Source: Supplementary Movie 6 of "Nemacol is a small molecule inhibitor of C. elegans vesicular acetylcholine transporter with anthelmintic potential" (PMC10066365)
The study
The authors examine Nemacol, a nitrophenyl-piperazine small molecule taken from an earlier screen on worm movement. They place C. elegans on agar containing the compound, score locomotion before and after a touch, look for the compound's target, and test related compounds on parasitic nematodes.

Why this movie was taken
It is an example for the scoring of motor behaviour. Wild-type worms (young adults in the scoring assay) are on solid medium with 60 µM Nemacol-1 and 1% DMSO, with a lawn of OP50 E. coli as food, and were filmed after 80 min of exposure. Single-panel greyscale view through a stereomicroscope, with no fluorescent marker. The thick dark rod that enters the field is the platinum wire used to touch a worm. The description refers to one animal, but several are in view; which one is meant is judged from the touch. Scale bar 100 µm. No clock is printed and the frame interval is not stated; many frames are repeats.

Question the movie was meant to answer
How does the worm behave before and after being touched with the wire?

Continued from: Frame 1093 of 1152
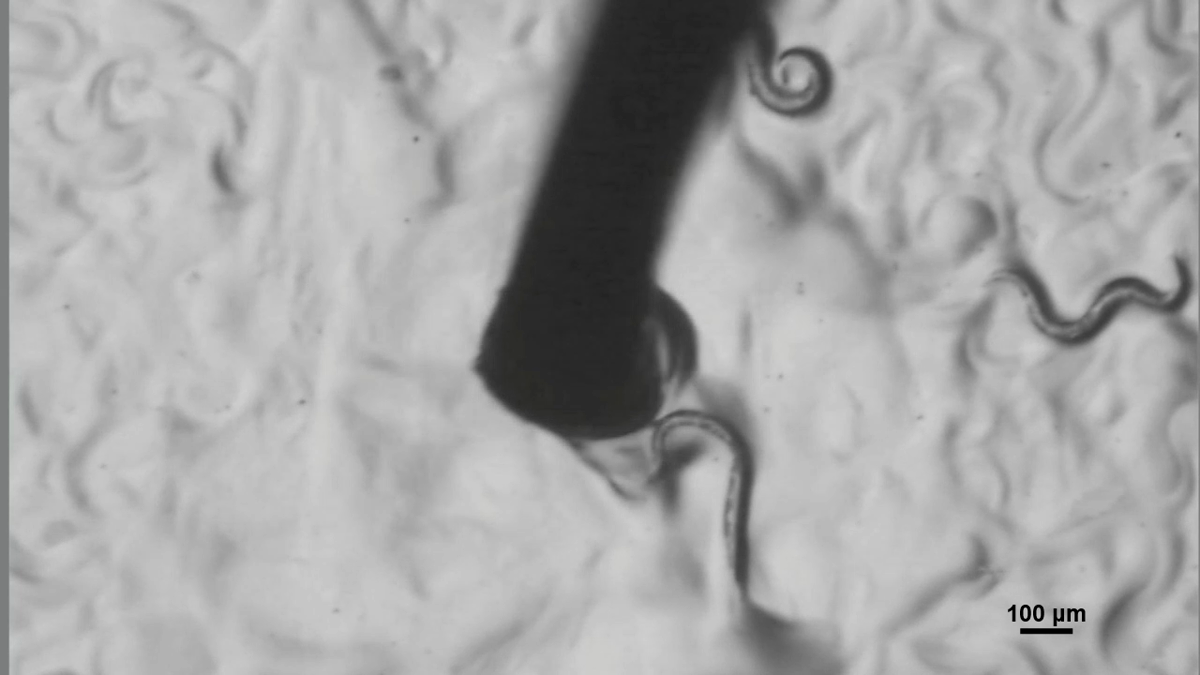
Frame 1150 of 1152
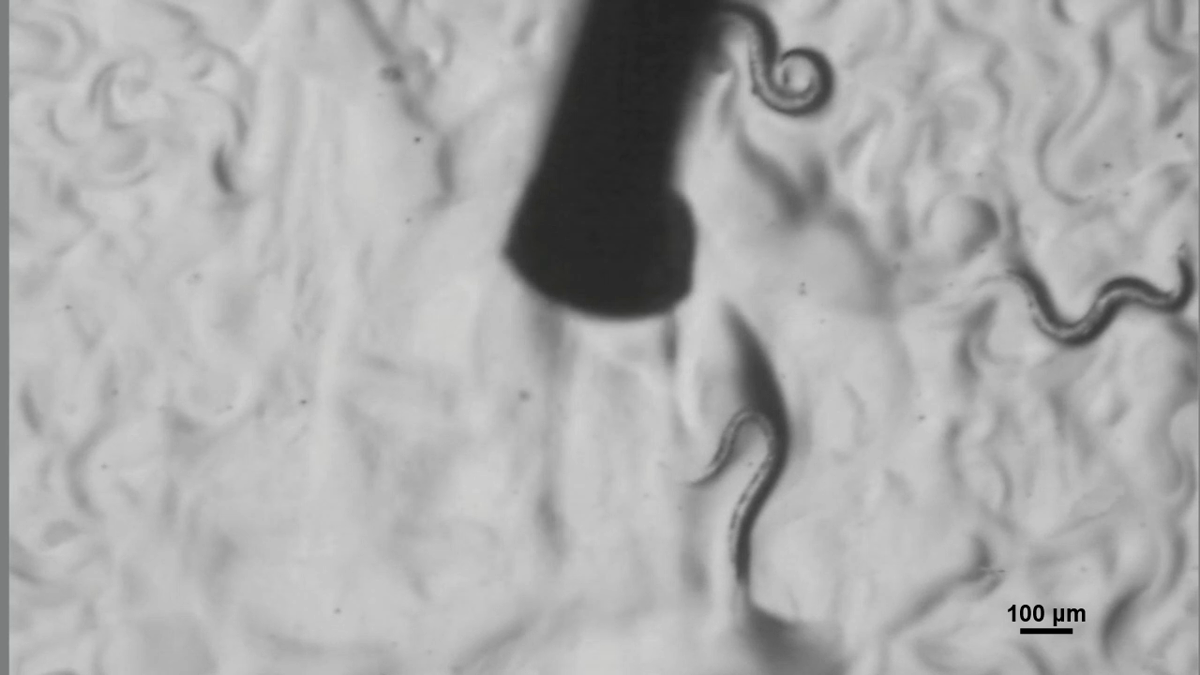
The worm ends the movie without a visible escape after repeated touches near both ends. The wire pushes the hooked head side once more, and when it lifts, the front has folded into a narrower hook, with lawn or liquid heaped along its outer edge. The posterior arm bends to follow, but its far end stays in place, so the body has not reversed. The new shape then holds while the wire is raised and scrapes the lawn alongside, apparently without contact; no wave or clear head foraging appears. The fold therefore looks imposed by the wire.

Nemacol-1 probably leaves too little coordinated motor output for crawling, perhaps through weakened cholinergic drive, but sensory loss and command failure remain unseparated, and there is no untreated control here. The other animals show that contraction itself is not abolished. The neighbour's inner end has crept a few tens of micrometres out of its furrow while its bends slide little, and the upper animal still holds its one-ended coil, so whole-body hypercontraction is unlikely.

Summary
In untreated *C. elegans*, touch neurons drive command interneurons, and cholinergic and GABA motor neurons turn that command into a travelling bend: reversal after anterior touch, forward crawling after posterior touch. After 80 min on Nemacol-1, the central worm launched no visible wave before touch and made no advance (frames 1–283); it only reshaped its front half and tail slightly, before the wire came near. The wire's first pass was probably above it. Clear contact near the presumed head (by 385, again by 430) left a folded front that neither straightened nor propagated (433–454). During that second press the tail filled about 35 µm more of its furrow and then stopped. Further presses and sweeps (463–730) reshaped the body only as the wire moved. A tailward shift at 730 followed the wire and stopped when it lifted. Touches near the presumed tail (by 865, 973, 1093) and renewed presses near the head (to 1150) also produced no visible escape. Friction and surface film probably held each imposed posture. Head and tail identity is uncertain: at 1150 the finer taper is at the hooked end I called the head. Because both ends were touched, the main finding survives a swap.

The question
Before touch, the worm is nearly immobile, holding a shallow bend with only slow, small changes of posture. After touch, it is moved by the wire but shows no sustained reversal, forward escape or propagated wave. The movie answers this clearly for one worm if the central animal is the intended one. Frames 1–283 show the pre-touch state, 433–454 the first aftermath, 730–865 the shift that ends with the wire, and 973–1150 later failures. In the paper's control film (Supplementary Movie 1, solvent only), a worm crawls steadily, then backs away from a head touch, makes a deep turn and leaves. Small responses under the wire could be missed here, and the unknown frame interval prevents timing a delayed response. The movie does not show why the worm fails to respond: sensory, command and motor defects remain unseparated.

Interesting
First, the upper animal coils on its own. One end curls steadily inward while the wire is away (757–845), and its tip is tucked inside a ring by 921; by 1077 the coil is seen to occupy only one end. This could reflect unbalanced dorsal–ventral contraction: worms with a weakened vesicular acetylcholine transporter coil strongly and move little (PMC8664489). Moderate confidence that the bending is active, low confidence in the cause. Score coiling over time in untouched treated and control worms, and image both muscle sides.

Second, the sinusoidal neighbour still bends and creeps. Its outer bend flattens by up to about 25 µm between 655 and 682 as its tip forms an opposite bend, its inner bends stay nearly fixed, and its inner end has left a few tens of micrometres of furrow by 1150. Worms on one plate therefore differ in how far output is lost. Moderate confidence. Track midlines with a dose series and solvent control.

Third, the central worm bends easily and keeps imposed shapes, suggesting weak drive rather than rigid contraction. Low to moderate confidence, because the wire can overpower muscle. Measure body length, image muscle calcium, and stimulate motor neurons or muscle separately with light; test aldicarb and levamisole responses.

